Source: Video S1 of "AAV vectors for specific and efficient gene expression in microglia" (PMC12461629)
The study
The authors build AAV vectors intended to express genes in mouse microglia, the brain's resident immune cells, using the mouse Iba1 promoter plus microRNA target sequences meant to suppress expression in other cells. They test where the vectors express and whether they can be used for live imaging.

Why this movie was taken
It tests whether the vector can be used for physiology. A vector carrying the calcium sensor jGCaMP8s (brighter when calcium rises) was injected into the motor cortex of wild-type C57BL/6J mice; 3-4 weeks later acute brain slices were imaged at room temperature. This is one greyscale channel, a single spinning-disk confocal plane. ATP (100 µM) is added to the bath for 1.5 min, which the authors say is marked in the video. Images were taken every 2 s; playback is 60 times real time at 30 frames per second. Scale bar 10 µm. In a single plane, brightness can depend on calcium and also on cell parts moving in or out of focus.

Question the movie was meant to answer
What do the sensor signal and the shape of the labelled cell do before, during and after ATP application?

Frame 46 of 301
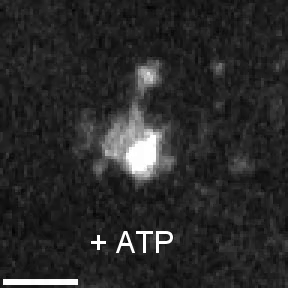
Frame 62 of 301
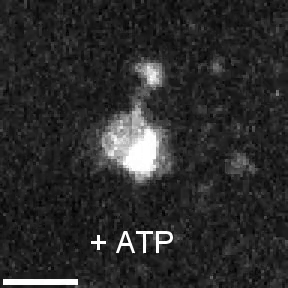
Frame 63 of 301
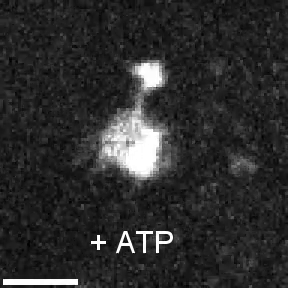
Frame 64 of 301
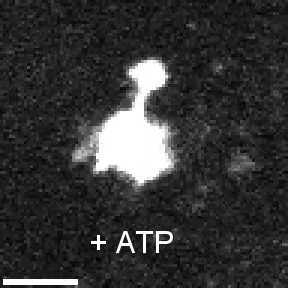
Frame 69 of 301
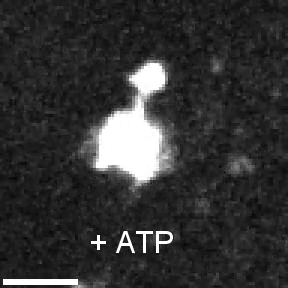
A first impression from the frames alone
Threshold-like calcium ignition after a silent delay of about 32 s. Seen: after the ATP mark appears, the sheet, stalk and bulb show no shared rise for about 16 frames. The sheet then brightens (62), the bulb nears saturation (63), and the stalk and thin margins saturate (64). Established: ATP washes into a slice gradually and ectonucleotidases degrade it, while IP3-driven ER release and calcium-induced release can be regenerative. Inference: a near all-or-none rise over 4-6 s after a long lag suggests a threshold, rather than calcium tracking a slow ATP ramp. A sharp ATP front or display clipping could imitate this.

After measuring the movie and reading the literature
Microglial calcium jumps after a 32-second ATP delay
In the one brain immune cell filmed, calcium showed no clear rise for about 32 seconds after ATP was switched on and then jumped throughout the cell within about 4 seconds, but delayed arrival of a strong ATP dose could look the same, so no internal trigger point is shown.

Microglia carry receptors that raise calcium when ATP appears. Here a slice is bathed in 100 uM ATP while one microglion reports calcium. The first reader saw about 32 s of silence, then a near all-or-none rise, and inferred a threshold inside the cell.

The tests that the threshold needs are missing: ATP arrival at the cell, graded doses, blockers and fast unclipped recording. None can be run on this movie. The evidence is one cell and one application.

What is seen is real. The label starts at frame 46. No compartment clearly steps before frame 62, although the sheet creeps upward, which movement could explain. Frame 62 is not secure, because an unrelated spot fluctuates as much. The bulb is clearly up at frame 63, and 6 of 6 compartments jump at frame 64. Since the display saturates, I measured pixels that never clip, chosen without using the response: 11% of peak at frame 63, 95% at frame 64. Clipping does not create the step. It does hide a partial decay afterwards, though the stalk does not share that decay. Background is steady, 2 of 2 other spots do not step, and 4 of 4 GFP movies measured show no one-frame jump above 9%.

The lag is already in the paper, which describes a variable delay and attributes it to solution exchange and the cell's response. Figure 6A shows 5 of 5 compartments in one field rising about 24-34 s after ATP, within about 8 s of one another (by eye). A mostly shared lag suggests delivery, my preferred explanation at about 70%.

The steepness does not decide the matter. A model with no feedback reproduces an 84% single-frame step in 21 of 48 assumed settings: 11 of 12 if exchange takes 5 s, 7 of 12 at 10 s, 3 of 12 at 20 s, none at 40 s. It gives at most about 10 s of lag, so the remaining dead time is assumed. If exchange was truly slow, regeneration would be needed; exchange speed was not measured. Store-release peaks and dose-dependent responder fractions are known from iPSC microglia (PMC8906810), so regeneration may well contribute.

One detail is unreported: the bulb leads its stalk in frame 63. In unclipped pixels the difference is small (0.25 against 0.14), so I give it little weight.

Verdict: observation confirmed in one cell, lag and step already in the source paper, threshold undecided. A co-perfused tracer with graded doses would settle it.

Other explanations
1. Regenerative, threshold-like ER release (about 25% as main cause of the lag; about 50% as a contributor to the steepness). For: 84% of the rise in one frame in 1 cell, then partial decay outside the stalk; 27 of 48 non-regenerative settings, including all slow 40-s ramps, are too gradual; iPSC microglia show a store-release peak and a dose-dependent fraction of responders. Against: 21 of 48 settings without feedback match; mechanism untested.
2. Display clipping makes the sharpness (under 5%). Against: never-clipped pixels chosen without using the response show the same step.
3. Focus, illumination or codec artefact (under 3%). Against: steady background, no repeated frames, no blending, 2 of 2 spots do not step at frame 64, 4 of 4 GFP movies have no jump above 0.09.
4. Movement into the plane (under 5% for the frame-64 event, 6 of 6 compartments together; possible for the slow sheet and bulb changes earlier).
5. Signal relayed from neighbouring cells responding to ATP (about 5%, untestable: only this sensor is imaged).

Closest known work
Nearest: PMC12461629 (source, opened): same lag, and step-like rise in Figure 6A, with the delay assigned to exchange and response. Left as new: only the rise time measured from unclipped pixels in 1 cell, and the weak within-cell order; the threshold reading is untested.
PMC8906810 (opened, passages): ADP/ATP on human iPSC microglia gives a rapid store-release peak then a sustained phase, EC50 0.65 uM for ADP, dose-dependent percentage of responders. Same biphasic shape; cultured cells, not slice bath delivery.
PMC9868579 (opened, passages): model of ATP calcium waveforms with CD39; no slice lag.
PMC12931998 (opened, passages): 100 uM ATP or ADP puffed onto cortical slices with microglial GCaMP6f; puff, not bath.
PMC5083710 (opened, passages): BV2 cells, delayed sustained concentration-dependent rise.
PMC4424843 (opened, passages): in vivo transients with latency after laser injury.
PMC11294448 (opened, abstract and introduction passages): BV2 latency to peak depends on place in an ATP/cytokine gradient.

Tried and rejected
Clipping, codec blending, duplicate frames and global brightness change as causes of the step: rejected. First unclipped mask: replaced because it was selected on the response (a check replaced by 39; step unchanged at 84%). First wash-in model: dropped because its F/F0 ceiling of 1.8 was below the data, replaced by a check. My first summary of the model quoted only its favourable EC50 of 1 uM; the full count is 21 of 48. Frame 62 as onset: not kept, since an unrelated spot also reached z=4.3. A slow ATP-linked rise before frame 62: neither shown nor excluded; the sheet drifts up after the label, while bulb slopes before ATP were as large or larger in several windows. A check failed on an import.

